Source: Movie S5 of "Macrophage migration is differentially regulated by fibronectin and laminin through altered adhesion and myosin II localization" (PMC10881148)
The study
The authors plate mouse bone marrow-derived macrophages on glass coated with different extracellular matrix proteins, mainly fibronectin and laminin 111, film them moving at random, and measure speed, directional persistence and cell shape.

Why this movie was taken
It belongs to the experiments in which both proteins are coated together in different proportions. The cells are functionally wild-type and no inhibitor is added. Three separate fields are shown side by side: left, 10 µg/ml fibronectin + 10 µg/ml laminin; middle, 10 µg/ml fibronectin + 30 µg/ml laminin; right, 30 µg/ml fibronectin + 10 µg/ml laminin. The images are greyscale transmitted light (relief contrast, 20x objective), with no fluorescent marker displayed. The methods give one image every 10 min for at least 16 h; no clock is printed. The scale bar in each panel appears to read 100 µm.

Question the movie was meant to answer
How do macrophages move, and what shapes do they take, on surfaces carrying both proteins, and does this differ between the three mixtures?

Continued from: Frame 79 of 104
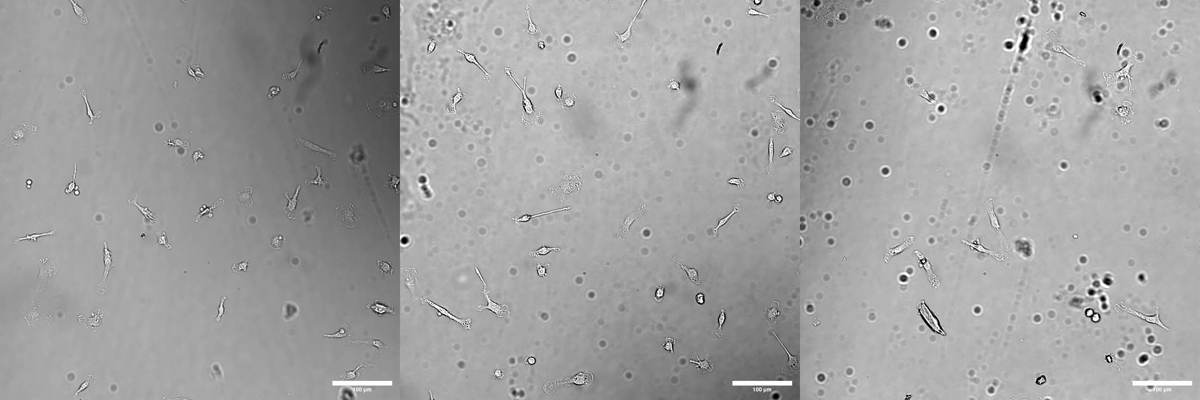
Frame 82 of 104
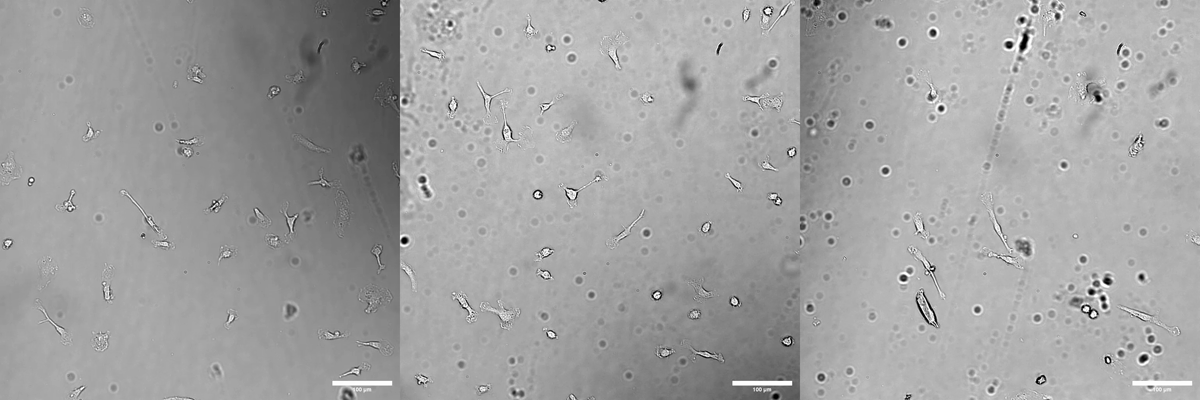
Macrophages on the laminin-rich mixture are rebuilding their shapes every 10 min or so. The 95 µm long-tailed cell becomes a sphere near its former front within one step and stays round for 20 min. It apparently shifts about 55 µm in one of those steps while still spherical, so it is weakly attached and may be drifting. It has not split, and either mitotic entry or transient loss of adhesion could explain it. The neighbour that crawled past it goes from a thin, ruffled sheet to a spindle. Its body then moves about 25 µm away from one ruffled tip, which stays nearly fixed, leaving a thin process between them.

Above them, another macrophage loses its long tail within 10 min, throws out several ruffled lobes, then keeps a front and grows a new tail. A probable neighbour flattens and becomes three-armed. Competition is therefore not limited to two ends: several Rac-driven protrusions may coexist before myosin II contraction removes some.

On the fibronectin-rich mixture, the probable daughters beside the debris remain round and touching, slower to respread than earlier pairs, while an adjacent cell stretches to about 105 µm. On the equal mixture, one macrophage also stretches, to about 85 µm.

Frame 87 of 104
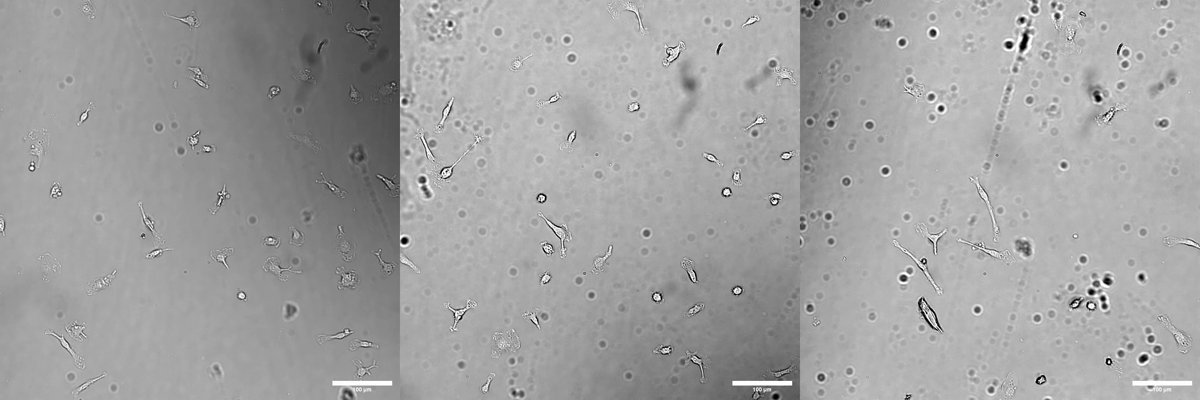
A macrophage on the laminin-rich mixture holds a general course while rebuilding its rear repeatedly. The cell that had thrown out several lobes travels about 120 µm in 50 min, roughly 2.4 µm/min. Its tail shortens and reappears at different angles, and by the end it trails a thin process again, about 95 µm overall. This supports a dominant Rac–Arp2/3 front outlasting each release of the rear by myosin II. The three-armed neighbour rounds, flattens into a thin sheet, then becomes a spindle.

The drifting sphere nearby re-spreads without splitting, extends a thin tail, and is probably the sphere now sitting near that tail's tip. An anchored process may have pulled it back. Rounding lasting 20-30 min therefore does not establish mitosis; in other interphase cells, partial loss of adhesion is enough to trigger it (PMC10165398).

On the fibronectin-rich mixture, the daughters beside the debris remain poorly spread, while a small macrophage becomes three-armed, so multiple protrusions occur there too. The equal mixture's 85 µm cell shortens within the first 10 min.

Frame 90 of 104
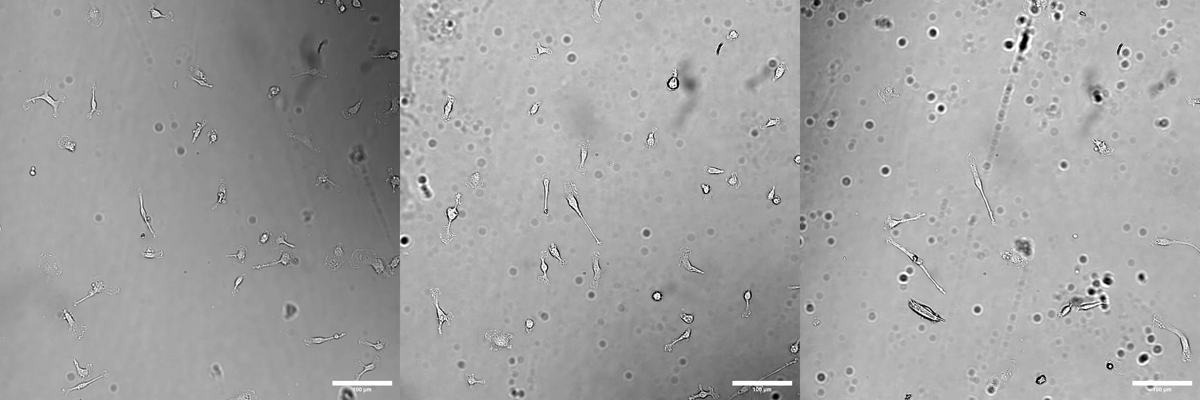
Macrophages on the laminin-rich mixture show a rapid, complete reversal. One trails a thin process for the first 10 min, with its ruffled front at the opposite end. By the next step, a broad ruffled sheet occupies the former tail end, and the cell then stretches a new tail to about 110 µm overall. A Rac-driven front probably formed at the old rear as the former one lost dominance, so rapid polarity switching is not specific to fibronectin.

The sphere above it, probably the one seen earlier, flattens again without splitting and becomes a spindle of about 60 µm, further weakening the mitotic reading. Another cell crawls away from a thin anchored tail, then rounds as the tail retracts; whether it will divide is unknown.

On the fibronectin-rich mixture, the slow daughters beside the debris finally become elongated. The lens-shaped object turns another 30° or so, while two bipolar macrophages stay near 120 µm long with little net travel.

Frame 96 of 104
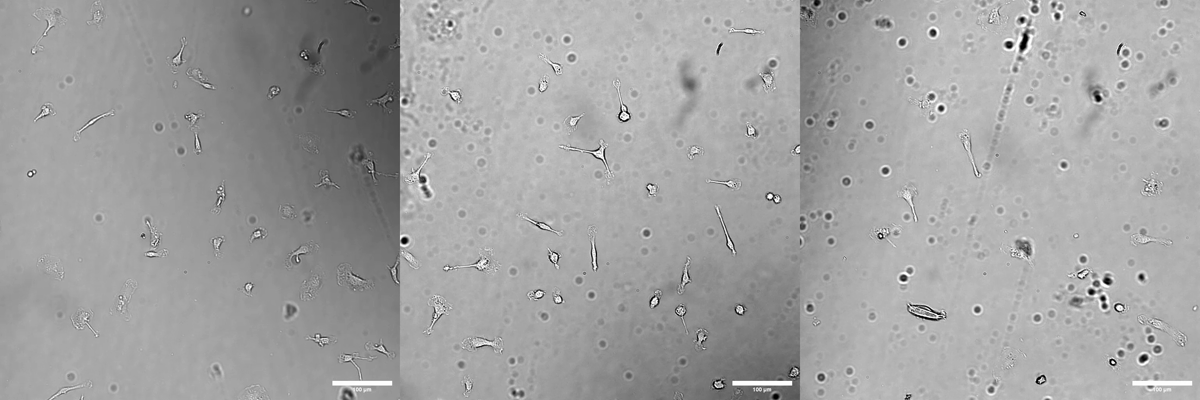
Macrophages on the laminin-rich mixture keep reversing polarity and rounding between crawls. The cell that had stretched to 110 µm loses its tail in one step, spreads into a many-lobed sheet, and meets a bipolar neighbour within a nominal 30 min. The neighbour then shortens from about 95 µm to a compact cell near its far tip in 20 min. Contact repulsion or ordinary release under myosin II tension could explain this. The first cell ends with three long arms, so competing Rac-driven fronts can outlast one step.

A single round cell stays round for about 20 min, then stretches to roughly 85 µm without splitting, and two neighbours also flatten. Another alternates between sphere and spread form while travelling, ending as a sphere on a 55 µm process. Here rounding looks like transient loss of adhesion rather than mitosis.

On the fibronectin-rich mixture, both 120 µm bipolar cells shorten; one withdraws its lower end and shifts upward, so balanced fronts can eventually resolve.

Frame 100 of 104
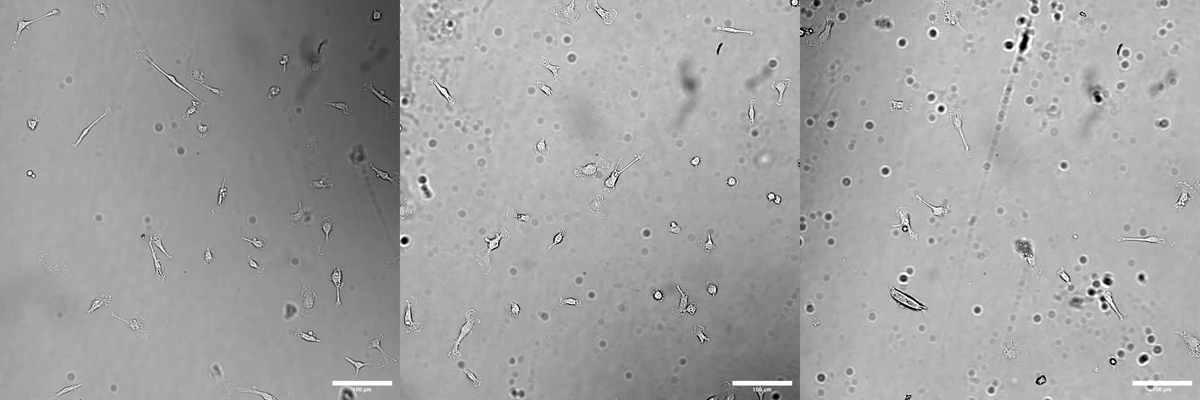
A particle-carrying macrophage on the fibronectin-rich mixture drags its load while repeatedly rebuilding its front. Its dark body moves about 40 µm with it in 40 min, so the particle is firmly bound or engulfed and does not prevent migration. The front broadens ahead of a thin tail, then splits into two opposed lobes at right angles to that axis, probably competing Rac-driven protrusions. Its neighbour loses its tail, stretches both ways to about 75 µm, then resolves toward its former tail end: another reversal.

The lens-shaped object turns about 15° and shifts roughly 35 µm. A ruffled sheet appears briefly at its leading end, so the attached cell is probably hauling it as well as turning it.

On the laminin-rich mixture, the three-armed macrophage becomes compact in one step. It and the sphere above it both re-spread by the end without splitting, again pointing to transient rounding. On the equal mixture, one cell goes from compact to about 150 µm long in 30 min, with spread ends pulling opposite ways, so extreme elongation occurs there too.

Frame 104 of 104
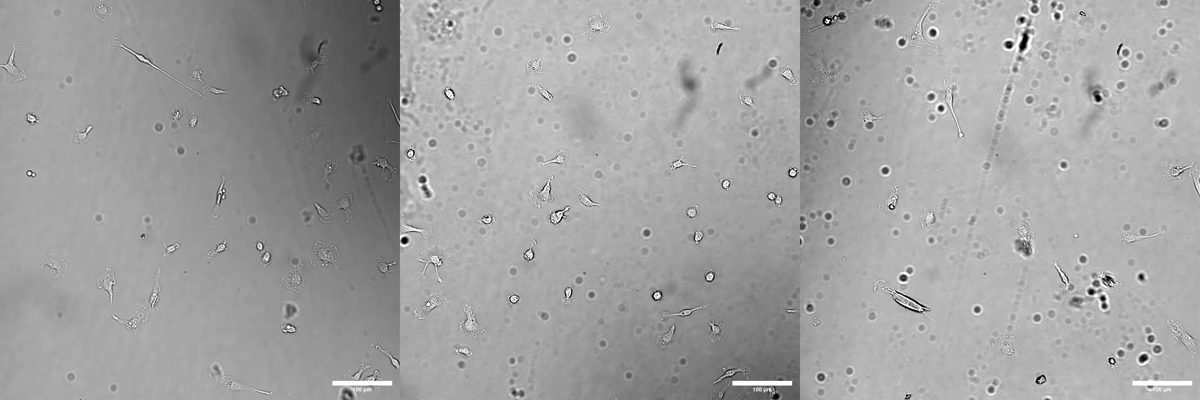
Macrophages keep swapping shapes to the end, and on the laminin-rich mixture travel does not require a stable shape. One with several arms spreads a sheet, becomes four-armed, trails a long process, then ends as a broad fan with thin retracting arms, moving about 100 µm in 40 min. Rac–Arp2/3 protrusion probably favours one side as myosin II clears the others. A macrophage below it instead loses its tail and remains a broad sheet for 30 min, barely moving: protrusion without polarity gives little travel. In a three-cell cluster, one rounds and re-extends within 20 min without dividing, again transient rounding.

On the equal mixture, a macrophage's tail first retracts, re-extends, then stays nearly fixed for 20 min while the body advances roughly 40 µm, stretching the cell to about 180 µm. The fibronectin-rich lens-shaped object hardly turns.

All three mixtures therefore support elongation and stretch-and-release, but not in equal measure. Across the film, compact cells make up about 30% of moving outlines on the laminin-rich mixture, against roughly 20% on the equal and 10-20% on the fibronectin-rich one. Laminin-rich cells also shift further per 10 min, about 13 against 9 µm, though drifting round cells add to this.

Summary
Macrophages move here by polarising, gripping the mixed coating and repeatedly breaking symmetry. No molecule is imaged; from other work, Rac–Arp2/3 probably drives the ruffled fronts, integrins anchor both ends and myosin II pulls in the rear. Seven images are repeats, so the 104 frames hold 97 time points, or 16 h at 10 min each. Spindles and long bipolar cells are present from the start. By about 1.5 h, bodies are advancing away from anchored tails, and by about 3 h an old tail becomes a new front. On the laminin-rich mixture, stretch-and-release is clear by about 5.8 h, and one cell keeps a general course at roughly 2.4 µm/min around 13 h while rebuilding its tail. Probable divisions interrupt crawling on all three mixtures by about 6.8 h. The best examples are an isolated laminin-rich cell by about 9 h, whose daughters then stay rounded to the end, and a spread fibronectin-rich cell that splits by 10 h, its daughters flattening within about 30 min. Shape switching continues to 16 h; the longest cell, about 220 µm, is on the equal mixture (frame 38), and another there reaches 180 µm at the end.

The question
The movie answers this in part. Macrophages on all three mixtures crawl at random and pass through the same shapes: spindle, long-tailed, bipolar, broad sheet and round (frames 1, 45, 82, 104). Reversals occur on laminin-rich (frame 90) and fibronectin-rich coatings (frames 22, 71). The balance between shapes differs. On the laminin-rich mixture, about 30% of moving outlines are compact, against about 20% on the equal and 10-20% on the fibronectin-rich mixture. Laminin-rich cells shift a median of about 13 µm per 10 min, against 9 µm on the other two, and the gap persists among elongated cells. Movie S1 of the same paper shows the same direction for the single proteins: cells on laminin are shorter, rounder and move further per step than those on fibronectin. Excess laminin thus seems to push cells toward laminin-like behaviour, while equal fibronectin keeps them closer to the fibronectin-like state. In another cell line, α6β1 on laminin also supports faster migration than α5β1 on fibronectin (PMC3391238). There is only one field per mixture, the fibronectin-rich field has few cells, round cells drift, and directional persistence was not measured, so this is a trend rather than a proof.

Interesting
First, rounding has at least two probable meanings. Some cells round and split (frames 58, 66, 79), while others re-spread unsplit (frames 84, 96, 100), mostly on the laminin-rich mixture. Partial loss of adhesion can round interphase cells (PMC10165398), which would fit spheres that jump tens of micrometres in one step. I am fairly confident both occur, less so about the cause. A DNA label with a cell-cycle reporter would separate them, and paxillin imaging would test adhesion loss.

Second, old tails often become fronts (frames 22, 71, 90). The rear may retain adhesions and actin machinery, making the cell bistable. The reversals are clear; the mechanism is a guess. Rac and RhoA biosensors, or local photoactivation of Rac at tails, would test it.

Third, a macrophage crawls onto a lens-shaped object about 65-70 µm long on the fibronectin-rich mixture (frames 5-9), stays with it for the rest of the film, and the object begins to turn by tens of degrees and later shift (frames 59, 71, 100). This looks like frustrated phagocytosis of a fragment too big to engulf. The arrival and the turning are clear; that the cell supplies the force is very likely, and what the object is remains unknown. Membrane and actin labels, then actin inhibition, would test the force.

